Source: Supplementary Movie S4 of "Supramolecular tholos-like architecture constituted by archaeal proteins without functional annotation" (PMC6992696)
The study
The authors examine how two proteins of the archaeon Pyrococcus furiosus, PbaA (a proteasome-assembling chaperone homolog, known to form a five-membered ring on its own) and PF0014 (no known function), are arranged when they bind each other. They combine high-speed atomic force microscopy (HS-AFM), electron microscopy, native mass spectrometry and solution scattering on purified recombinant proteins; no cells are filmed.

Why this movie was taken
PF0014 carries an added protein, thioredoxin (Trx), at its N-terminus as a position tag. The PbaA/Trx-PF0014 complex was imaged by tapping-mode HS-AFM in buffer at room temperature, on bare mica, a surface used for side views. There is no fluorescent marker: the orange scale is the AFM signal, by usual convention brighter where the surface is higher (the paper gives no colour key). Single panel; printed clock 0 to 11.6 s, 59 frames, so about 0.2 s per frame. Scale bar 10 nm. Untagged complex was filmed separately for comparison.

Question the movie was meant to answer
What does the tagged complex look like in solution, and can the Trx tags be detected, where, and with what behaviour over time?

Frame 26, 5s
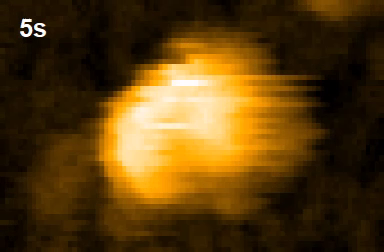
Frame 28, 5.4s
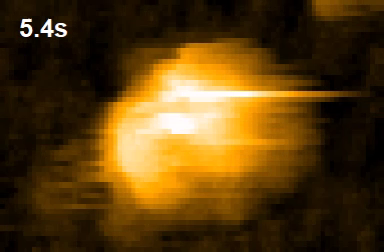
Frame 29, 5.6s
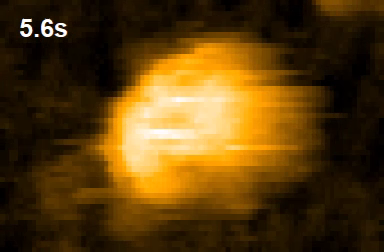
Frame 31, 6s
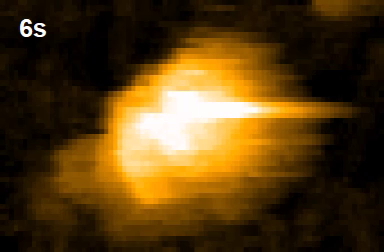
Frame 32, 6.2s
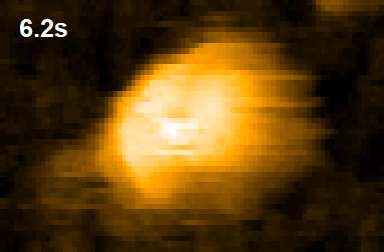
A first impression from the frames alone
Tall, several-line patches repeatedly appear and vanish over the middle of the tagged complex. Seen: patches about 3 to 7 nm across rise over the middle (4.4-4.8, 5.4, 6, 6.8-7.2, 8.8, 10.2-10.6 s; also at 0 s), change shape within 0.2 s, and leave a two-part body beneath. Established: Trx is a compact domain of about 12 kDa, 3 to 4 nm across. Inference: one or more Trx tags on flexible links near PF0014's N-terminus visit the middle faster than the frame rate. Notes on the paper's untagged movies record no comparable multi-line patch, but those recordings are short.

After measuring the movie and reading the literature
Flickering bump on protein's waist, probably its tag
In the one tagged protein complex filmed, a bump comes and goes over the waist; it is real, and is most likely one or more of the loosely held tags that the authors added and already reported as moving there.

PbaA and PF0014 form a 10:10 barrel, two five-membered PbaA rings joined by PF0014 columns. Here PF0014 carries thioredoxin (Trx) at its N-terminus, and one complex lies on its side under the AFM tip.

What could not be tested comes first. There is one tagged molecule, no tag-cleavage or tag-position control, and no long untagged full-length recording at matched force. One measurement also goes against a simple reading: when each particle is compared with its own usual state, the untagged complexes in S5 show waist rises as large as the tagged one (over 16 grey units in 4 of 59 tagged frames and in 3, 1 and 3 of 80 for the three untagged particles).

The bump itself is real. Connected excess over four or more scan lines is present in 27 of 59 frames, 25 of them in frames 23-56, against about 8 or 17 expected under two shuffles. It keeps to one spot (0.6 nm scatter along the fast axis), spans neighbouring lines (correlation 0.63), and is largely reshaped one frame later (0.15). Drift is at most about 0.2 nm. Background and tail roughness do not rise with it. The display saturates, so true height is unknown.

Level does separate the movies. The waist stands above both lobes by more than 8 units in 14 of 59 tagged frames, 0 of 12 in S1 and 0 of 240 in S5. My first version of this test lacked power; the second recovers nearly all artificial bumps up to 3.5 by 5 nm, but only about half of 6 by 7 nm ones. The tagged waist starts shallower, which helps it cross the threshold. S1, the paper's control, is short: 6 of 42 equally sampled windows of the tagged movie are also empty. S5 lacks PbaA's mobile tails, so it cannot exclude them.

Flexible Trx over the shaft remains the best reading, about 70% likely, supported by extra EM density round the shaft. It is the paper's own: a "smaller lobe dynamically moved around the dumbbell-shaft region (Supplementary Movie S4)". The nearest other paper opened, on Cas9, shows a protruding domain that likewise vanishes briefly.

What is left is timing in one molecule: 1 of 21 frames positive from 0.2 to 4.2 s, 25 of 34 until 11.0 s, none in the last three, when the round lobe and rim are lower. Clustering survives three other baselines, but the quiet spell does not look empty under the lowest one (13 of 21). Its cause is untested. The observation is confirmed, ordinary and already reported, so it scores low.

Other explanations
1. Partial loosening, rocking or a different pose, so that the complex's own parts rise. About 11%. For: round lobe and rim fall in the last second; lobe spacing is 8.3 nm here against about 9.8 and 11.9 nm in S5 and S1 (farthest-window estimate), so pose may differ; S5 waists fluctuate too. Against: outline stays put, body mostly recovers between patches.
2. Mobile C-terminal segments of full-length PbaA, which the paper says become mobile. About 9%. For: S5 lacks them and cannot exclude this. Against: S1 has them, 0 of 12 frames, but S1 is weak (6 of 42 matched windows are empty in S4); about 30 residues is small for the patch.
3. Tip-force, feedback or tip-contamination bursts. About 8%. For: some lines trail right in frames 25, 28, 31, 37. Against: fixed place, line coherence, no rise in background or tail roughness.
4. A loose protein landing on top. About 2%. Against: returns to one place within 0.6 nm along the fast axis.

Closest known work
PMC6992696 (source, opened): same movie, place and cause. Left over: counts, timing, and the limits of its untagged control.
PMC5681550 (opened): nearest other paper. In HS-AFM of Cas9-RNA-DNA a protrusion assigned to the HNH domain repeatedly disappears briefly, measured by local correlation. Same kind of signal; differs in being a native, functional domain.
PMC5627353 (abstract only): domain flip-flop in cellobiose dehydrogenase by HS-AFM; similar kind.
PMC12717009 (abstract only): millisecond HS-AFM of tethered FG domains; related, not the same.

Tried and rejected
My first untagged comparison was underpowered: artificial bumps were found in only 0-100 of 240 S5 frames and 0-1 of 12 in S1. It was replaced by a measure with lobes set farther from the waist. Under that measure S5 has 6 of 240 frames above 3 units and none above 8.
Mass moving between patch and side blob: no anticorrelation (rho +0.40 overall, +0.13 in frames 23-50). Rim-to-middle exchange: weak (-0.15, p 0.26; -0.25, p 0.20). Drift: at most about 0.2 nm. Frame-difference detection in S5: swamped by rotation and whole-frame brightness changes (108 hits). Robust top height: S5 also shows brief rises of 17-23% that partly coincide between particles. S5 particle separation was automatic and not checked frame by frame.

